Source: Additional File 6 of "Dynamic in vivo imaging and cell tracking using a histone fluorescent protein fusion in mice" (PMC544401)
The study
The authors made mouse embryonic stem (ES) cells and mice carrying a CAG::H2B-EGFP transgene, in which human histone H2B fused to EGFP is driven by a constitutive promoter, and evaluate it as a chromatin label for imaging with several types of microscope.

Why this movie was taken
It is the short-term, high-resolution time-lapse example, filmed in living transgenic (Tg/+) ES cells cultured on the microscope stage. Green is H2B-EGFP, which marks chromatin; there is no cytoplasm or membrane marker. Single panel, spinning disc confocal; the related figure describes rendered z-stacks (0.2 µm steps over 40 µm). No drug or other treatment is described. The movie has 61 frames, assembled at 12 frames/s. A small, hard-to-read clock at top left appears to run from about 6 s to about 4260 s (roughly 71 s per frame); the related figure describes a 25 min recording, so the real duration is uncertain. No scale bar is visible in the supplied frames.

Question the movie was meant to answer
What can be seen of the behaviour of individual cells over time with this chromatin label, and can each nucleus be followed from frame to frame?

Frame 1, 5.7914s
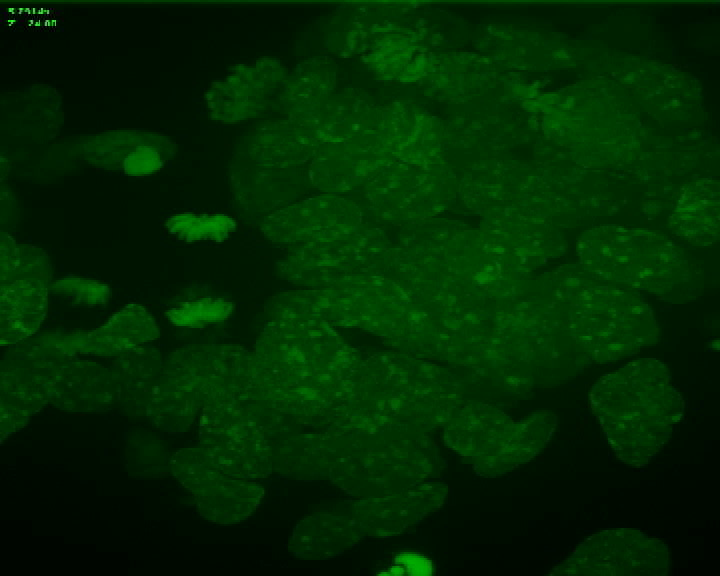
These mouse ES cells are growing as a packed, multilayered colony, and H2B-EGFP is built into their nucleosomes, so the signal follows chromatin through the cell cycle. Cytoplasm and membranes are unlabelled, so the dark space around a mitotic figure may be the rounded body of the dividing cell. ES cells are known to cycle quickly, with short gap phases, so a colony should hold many mitoses at once. The movie asks whether chromatin alone lets us follow each cell through division or death.

The colony is proliferating without synchrony. Most cells are in interphase, with smooth oval nuclei dotted with bright foci, probably chromocentres, the clustered pericentromeric heterochromatin typical of mouse. At the colony's upper edge, one cell's chromatin has condensed into a lumpy mass of separate chromosomes, suggesting late prophase or prometaphase, and similar arms show in cells nearby. Beside the colony, two dense, parallel chromatin bars with ragged edges face each other. They are probably sister sets in anaphase, though two neighbouring metaphase plates are possible; their next movements should decide. A smaller pair lies further from the colony: one bar trails a comb of chromosome arms toward a blurred, fringed partner, so a second cell is probably in anaphase. A smooth, compact body against a paler nucleus and very bright clumps below the colony look pyknotic, probably dying cells. Overlapping nuclei in the colony's centre will be hardest to track.

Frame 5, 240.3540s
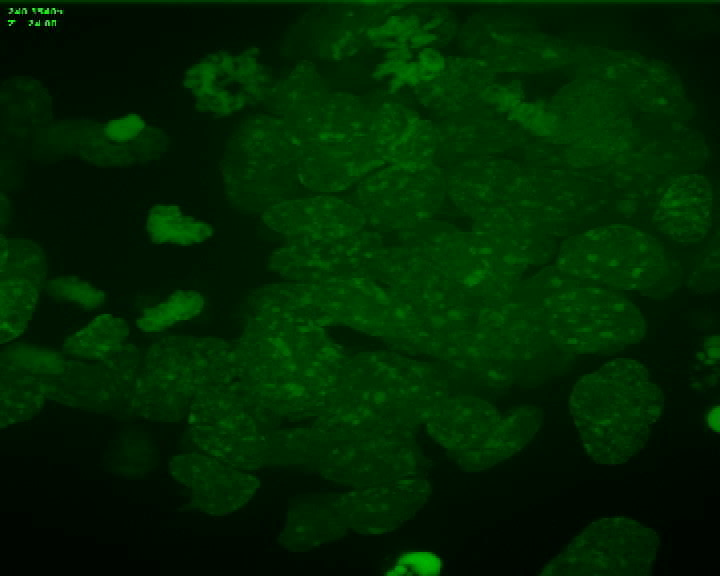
The colony's mitotic cells moved on through different stages within four minutes, while interphase nuclei kept their shapes and foci and could be followed individually. The cell at the upper edge has gone from a lumpy mass to an open ring of chromosomes with arms pointing outward. This fits a prometaphase rosette seen roughly end-on, probably with chromosomes captured around the spindle and their arms pushed outward. Deeper in the colony, another cell drew its scattered arms into a narrow band, consistent with congression to a metaphase plate.

The paired bars barely changed their spacing, but lost their ragged fringes, thickened and tilted in opposite directions. This favours sister sets past their main separation, with chromosome arms compacting in late anaphase or early telophase, over two metaphase plates. Tilting may accompany cytokinesis, though no membrane is visible.

The compact body travelled across the paler nucleus, so it is a separate object, probably an apoptotic remnant.

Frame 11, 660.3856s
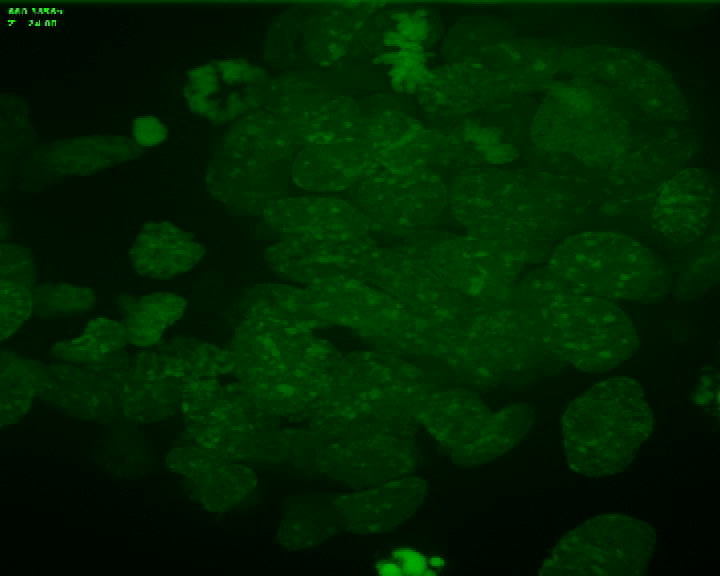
Neighbouring cells passed opposite ends of mitosis within seven minutes. Deep in the colony, the cell whose chromosomes had formed a plate entered anaphase: the band held for about two minutes, then split within the next two into parallel sets that moved apart. That abrupt start fits the spindle checkpoint being satisfied and separase cutting cohesin, with spindle microtubules then pulling the sisters apart. Near the colony's top, a cell drew its splayed chromosomes into a narrow plate with projecting arms, probably reaching metaphase. At the colony's lower left, another nucleus began to enter mitosis: its fine speckle gathered into coarse threads from about 480 s, probably prophase. The rosette cell remained a ring, thicker and more open, so it may be waiting on attachments or be a metaphase plate seen end-on.

The paired bars are now clearly telophase daughters. The upper one swelled into a rounded, paler, textured nucleus, doubling its area while its total H2B-EGFP signal stayed about the same, as expected when the same chromatin decondenses. The lower broadened more slowly. The bar of the smaller pair thickened and smoothed in the same way.

The compact body rounded up and moved off its neighbouring nucleus. The bright clumps below the colony remain a large body with several smaller spheres, consistent with apoptotic fragments.

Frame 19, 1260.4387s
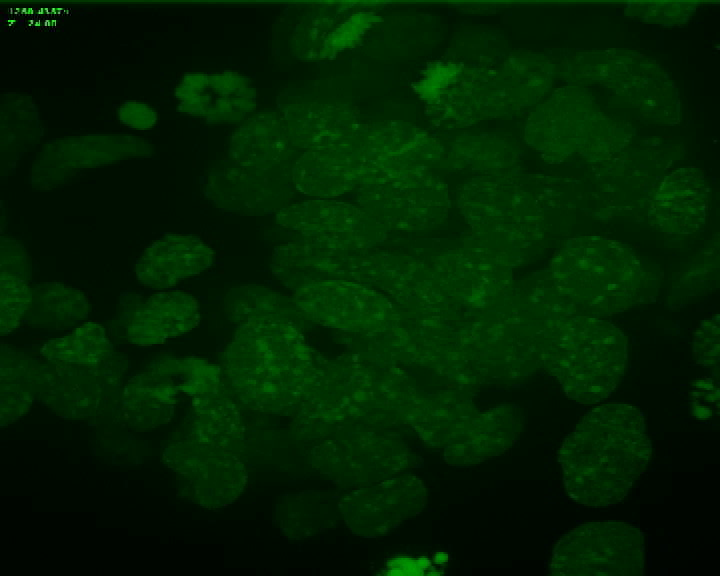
The cell near the colony's top satisfied its spindle checkpoint and divided its chromosomes. Its plate tightened by about 780 s and was still a band at 840 s; by 900 s it had opened into parallel threads and by 960 s into a hollow barrel, two facing sets still bridged by their arms. The sets then drew apart from about 0.8 to 1.7 nuclear diameters between 960 and 1200 s and moved little afterwards, so the spindle's main separating work took about five minutes. The trailing fringes are probably chromosome arms lagging behind kinetochores pulled toward the poles.

The rosette cell remains unsplit after at least 17 minutes, though its ring has flattened, probably because the spindle is tilting. Neighbours evidently time anaphase independently, as expected if each spindle is checked within its own cell. At the colony's lower left, the nucleus that had been condensing turned into thick threads gathered in an arc around a clear centre, consistent with prometaphase.

Both older telophase daughters are now oval, speckled nuclei, the lower having caught up in decondensing. One deep anaphase set loosened in place, and from about 1200 s a pale, speckled oval nucleus lies there, so it probably decondensed. Its sister disappeared against a large pale nucleus, exposing a limit to tracking.

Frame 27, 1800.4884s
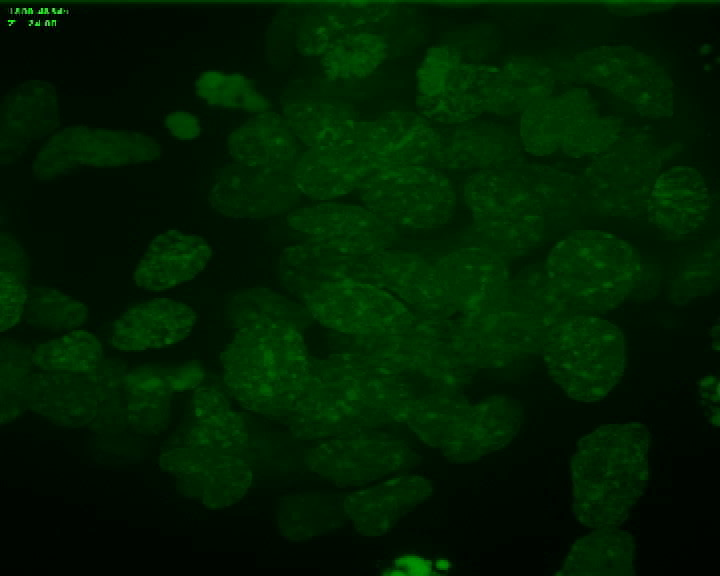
The rosette cell is still held before anaphase, at least 26 minutes after its ring first appeared, and its spindle is probably rocking. Its chromosomes looked like a ring until about 1320 s, a narrow lumpy bar at 1500 s, an open ring again by 1620 s and a bar once more at 1800 s. Chromosomes are unlikely to congress and scatter that fast, so this is probably one flat ring seen from changing angles. The checkpoint may still be detecting poor attachments, though chromatin alone cannot show that.

Near the colony's top, the separated sister sets entered telophase. One stayed a dense bar until about 1380 s, then broadened steadily into a rounded, granular mass by about 1680 s; the other lost its fringe and smoothed, consistent with arms compacting and nuclei re-forming.

The lower-left arc flattened into a band, then became two end-to-end clumps. Because they lie along the band, a ring cut edge-on seems likelier than anaphase.

The compact body drifted toward the rosette cell without decondensing, as expected of a pyknotic remnant.

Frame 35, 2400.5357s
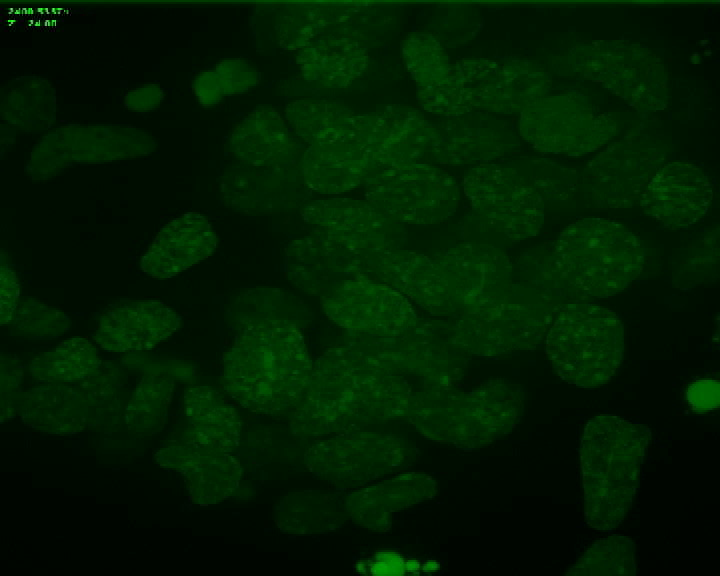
The rosette cell still shows no clear anaphase, about 36 minutes after its ring appeared. Its chromosomes opened into a gapped ring around 2040-2160 s, then presented as a compact, two-lobed mass by 2400 s. The return of the ring again favours a tumbling spindle, probably still under checkpoint arrest. Its lumps now look smooth, without projecting arms. In drug-arrested human cells, chromosome arms keep shortening and thickening for as long as mitosis is blocked (PMC12592473), so this fits a long arrest; a failing mitosis leading to death is also possible, and the two lobes alone don't establish sister separation.

The oldest daughter pair is settling into interphase: their lumpy outlines have smoothed into ovals, and the nuclei have moved further apart, probably as the daughter cells respread. Near the colony's top, one younger daughter became a smooth oval and the other a granular disc, consistent with continuing nuclear re-formation.

The lower-left mitotic figure flattened into a smooth, narrow bar by 1980 s and then paled without a visible split. Its paler bar is still there at 2400 s, so it may be leaving the focal plane or decondensing. The pyknotic body touched the outline of the rosette around 2040-2100 s and drifted away. At the colony's far edge, the large, dense sphere that has come in and out of view since about 240 s now lies more fully within it, mostly without its satellite fragments; it is probably an apoptotic body.

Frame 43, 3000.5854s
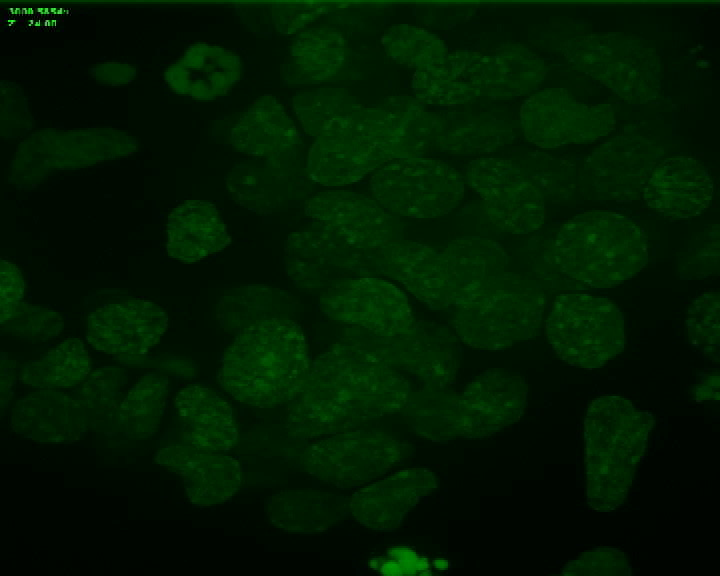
The rosette cell has still not separated its chromosomes, about 46 minutes after its ring appeared. Its two-lobed mass reopened into a single ring within about a minute and stayed open through 3000 s, so the lobes were not sister sets but probably the ring seen obliquely. The ring's dark centre has enlarged, with blunt chromatin lumps projecting inward, fitting chromosomes arranged around a spindle viewed end-on. Prolonged checkpoint arrest remains likely; the smooth lumps keep mitotic failure possible, but the intact ring gives no sign of death yet.

The oldest daughters moved farther apart, and the upper nucleus changed gradually from an elongated oval to a compact, slightly angular shape, probably as its cell moved or changed its spreading, though rotation could contribute. Near the colony's top, the younger smooth daughter nucleus now shows more foci, consistent with interphase chromatin returning. At the lower left, the pale mitotic bar persists as a smooth, blurred streak, still without a visible split.

The dense sphere at the colony's far edge slid out of view from about 2760 s while its small satellite fragments came back in, so the irregular clumps left there are probably the same fragments seen beside it earlier rather than a fresh break-up.

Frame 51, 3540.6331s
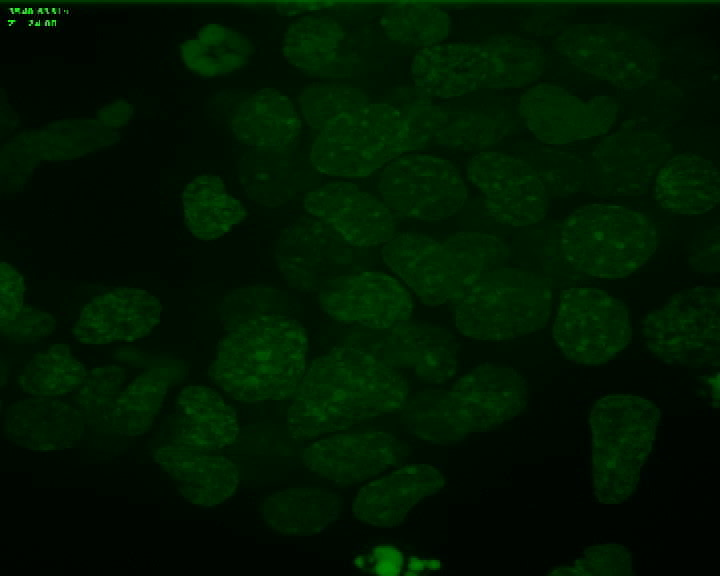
The rosette cell still has not separated its chromosomes, about 55 minutes after its ring appeared. The ring stayed open, but from about 3360 s it became lopsided, denser on one side, and by 3540 s its centre had narrowed. Another tilt of the spindle explains this best. Its chromatin also looks smoother, which keeps mitotic failure possible, but it has not collapsed or fragmented.

The oldest daughters continue to separate, the upper nucleus moving toward the colony's upper edge. It narrowed and gained a notch that deepened over several minutes, while keeping its speckled interphase texture, so the cytoskeleton is probably deforming it as the cell moves. The lower nucleus flattened into a longer oval.

The pyknotic body has wandered back to the tip of the elongated nucleus outside the colony, the same neighbourhood in which it began. It has kept its size but has lost about two-thirds of its brightness, while interphase nuclei lost only about a third, so beyond bleaching it is probably leaving the focal plane or losing its EGFP signal. It may be carried by, or held inside, the neighbouring cell, but without a membrane marker this cannot be shown. Below the colony, the apoptotic cluster keeps one large sphere with smaller, separate ones; the large sphere is now paler than its brightest small neighbour.

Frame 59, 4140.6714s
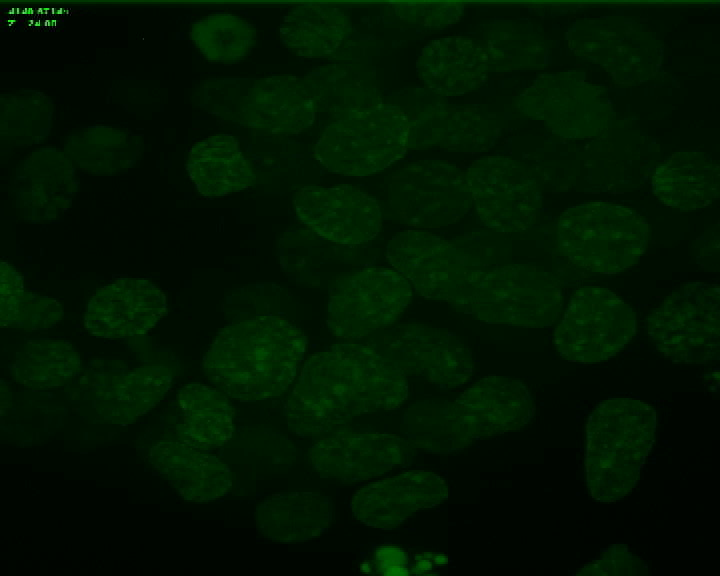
The rosette cell still has not separated its chromosomes, about 65 minutes after its ring appeared. The lopsided ring evened out and by 4140 s is a closed, smooth-rimmed annulus around a small round centre, so the one-sided density was probably another tilt. Checkpoint arrest remains likely. Its chromosome arms no longer stand out, and the ring's outline covers about a quarter less area than at 3000 s. Chromosome arms shortening and thickening during a long arrest would explain both, though a shift in focal plane could also contribute.

The upper of the oldest daughters kept moving toward the colony's edge, and its notch became shallower, leaving a compact, angular nucleus. That recovery supports temporary deformation by the cytoskeleton rather than nuclear break-up.

Outside the colony, the elongated shape resolved into two nuclei, an oval and a second, speckled one beside it, so some of the earlier length was probably overlap. The pyknotic body was clear of the oval nucleus around 3840 s and then came to overlap it. Because the cytoplasm is unlabelled, a gap between body and nucleus neither supports nor excludes uptake by that cell.

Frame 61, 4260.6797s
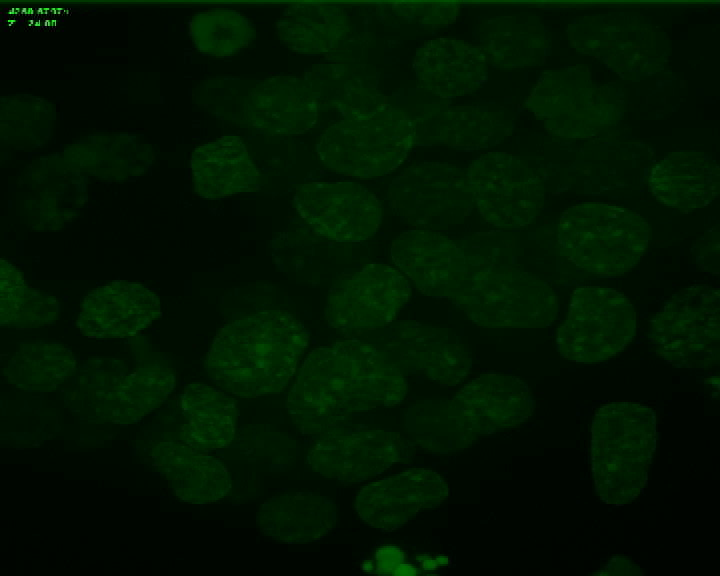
The rosette cell ends the movie without dividing its chromosomes, about 67 minutes after its ring appeared by this clock, while neighbours went from plate to separated sisters in minutes. The closed, smooth annulus kept its form over these two minutes, most simply a prolonged checkpoint arrest. Repeated illumination could contribute: strong 488 nm light delays chromosome alignment and lengthens mitosis in human RPE1 cells, on average from about 20 to 29 minutes (PMC10620154), though nothing here tests that. Because separate arms are no longer distinct, a failing mitosis on the way to death also remains possible.

The oldest daughters remain in interphase, with speckled, uncondensed chromatin, and have drifted slightly farther apart. The upper nucleus became squarer without fragmenting, again suggesting cytoskeletal forces as its cell moves or spreads. A tapered interphase nucleus beyond the colony's opposite, lower edge likewise became a blunt oblong.

The pyknotic body crossed the oval nucleus to the gap between it and its speckled neighbour, so it is still moving over that cell. The apoptotic spheres below the colony stayed smooth and dense, the largest now paler than the brightest small one. Most interphase nuclei can be matched between frames, but in the deeper layers nuclei overlap, and one became more distinct behind a large neighbour, so tracking there would need the full z-stack.

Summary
Mouse ES cells in this colony divide asynchronously. H2B-EGFP stays in their chromatin throughout, so it reports condensation, chromosome alignment, separation and decondensation. At 6 s, interphase nuclei surround several mitotic cells, including two probable anaphase pairs beside the colony. The sisters nearer the colony decondensed from about 240 s and were speckled interphase nuclei by 1260 s; the upper nucleus doubled in area by 660 s with little change in total signal. They drew slightly closer until about 1260 s, then moved roughly three times as far apart by the end. Near the colony's top, a cell aligned its chromosomes by 660 s, began anaphase between 840 and 900 s, finished separating its sets by about 1200 s, and re-formed nuclei by 2400 s. This abrupt split fits release of the spindle checkpoint and cohesin cleavage, though neither is labelled. A neighbouring cell formed a chromosome ring by 240 s and never visibly divided; its ring was smooth, closed and smaller at 4260 s. Condensed spheres below the colony are probably apoptotic fragments, already separate at the start. Interphase nuclei dimmed by about 45%, probably from bleaching. The clock advances in steps of 60 or 120 s; if the recording really lasted 25 minutes, all intervals shrink to roughly a third.

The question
Partly answered. Chromatin alone distinguishes interphase, prophase, prometaphase, metaphase, anaphase, telophase and probable apoptosis. Isolated and peripheral cells can be followed: the paired sisters from 6 s to 4260 s, the top plate into its daughters by 2400 s, the ring cell throughout, and a pyknotic body that left a neighbouring nucleus, brushed the ring cell and came back. Deformation and drift of individual nuclei are also visible. Not every nucleus can be followed. Nuclei overlap in deeper layers. Of one deep anaphase pair, a set probably became a speckled oval nucleus from about 1200 s, but its sister was lost against a large nucleus. The lower-left cell was followed from condensation at about 480 s to a smooth bar that paled after 1980 s without a visible split, so its fate is unknown. Neither cell boundaries, cytokinesis nor engulfment can be seen. Full z-stacks and a membrane marker would help.

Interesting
The ring cell outlasted neighbouring divisions, whatever the clock's accuracy. It may be arrested by the spindle checkpoint, or failing and heading toward death. Its loss of distinct arms and shrinking outline fit the shortening and thickening of chromosome arms known from mitotic arrest (PMC12592473), which favours arrest, though a focal shift is not excluded. The delay is fairly certain, its cause is not. Imaging Mad2 and tubulin, inhibiting Mps1, and following the cell for longer would test this.

At least five cells were in mitosis at the start and one more began condensing by about 480 s, but no later entry was clear, and by 4260 s the ring was the only clear mitotic figure in this plane. Illumination may have delayed mitotic entry: 488 nm light is reported to inhibit entry and prolong mitosis in other cells (PMC10620154). Chance or loss from the focal plane could also explain it. Confidence is low. Mitotic counts in full z-stacks across light doses, with unexposed colonies as controls, would test it.

One nucleus at the colony's edge, opposite the paired sisters, kept fine, roughly parallel striations from 6 s to 4260 s without entering mitosis. Envelope folds pressing on chromatin seem likelier than prophase threads, with moderate confidence. Lamin B1 and phospho-H3 labelling would separate these.

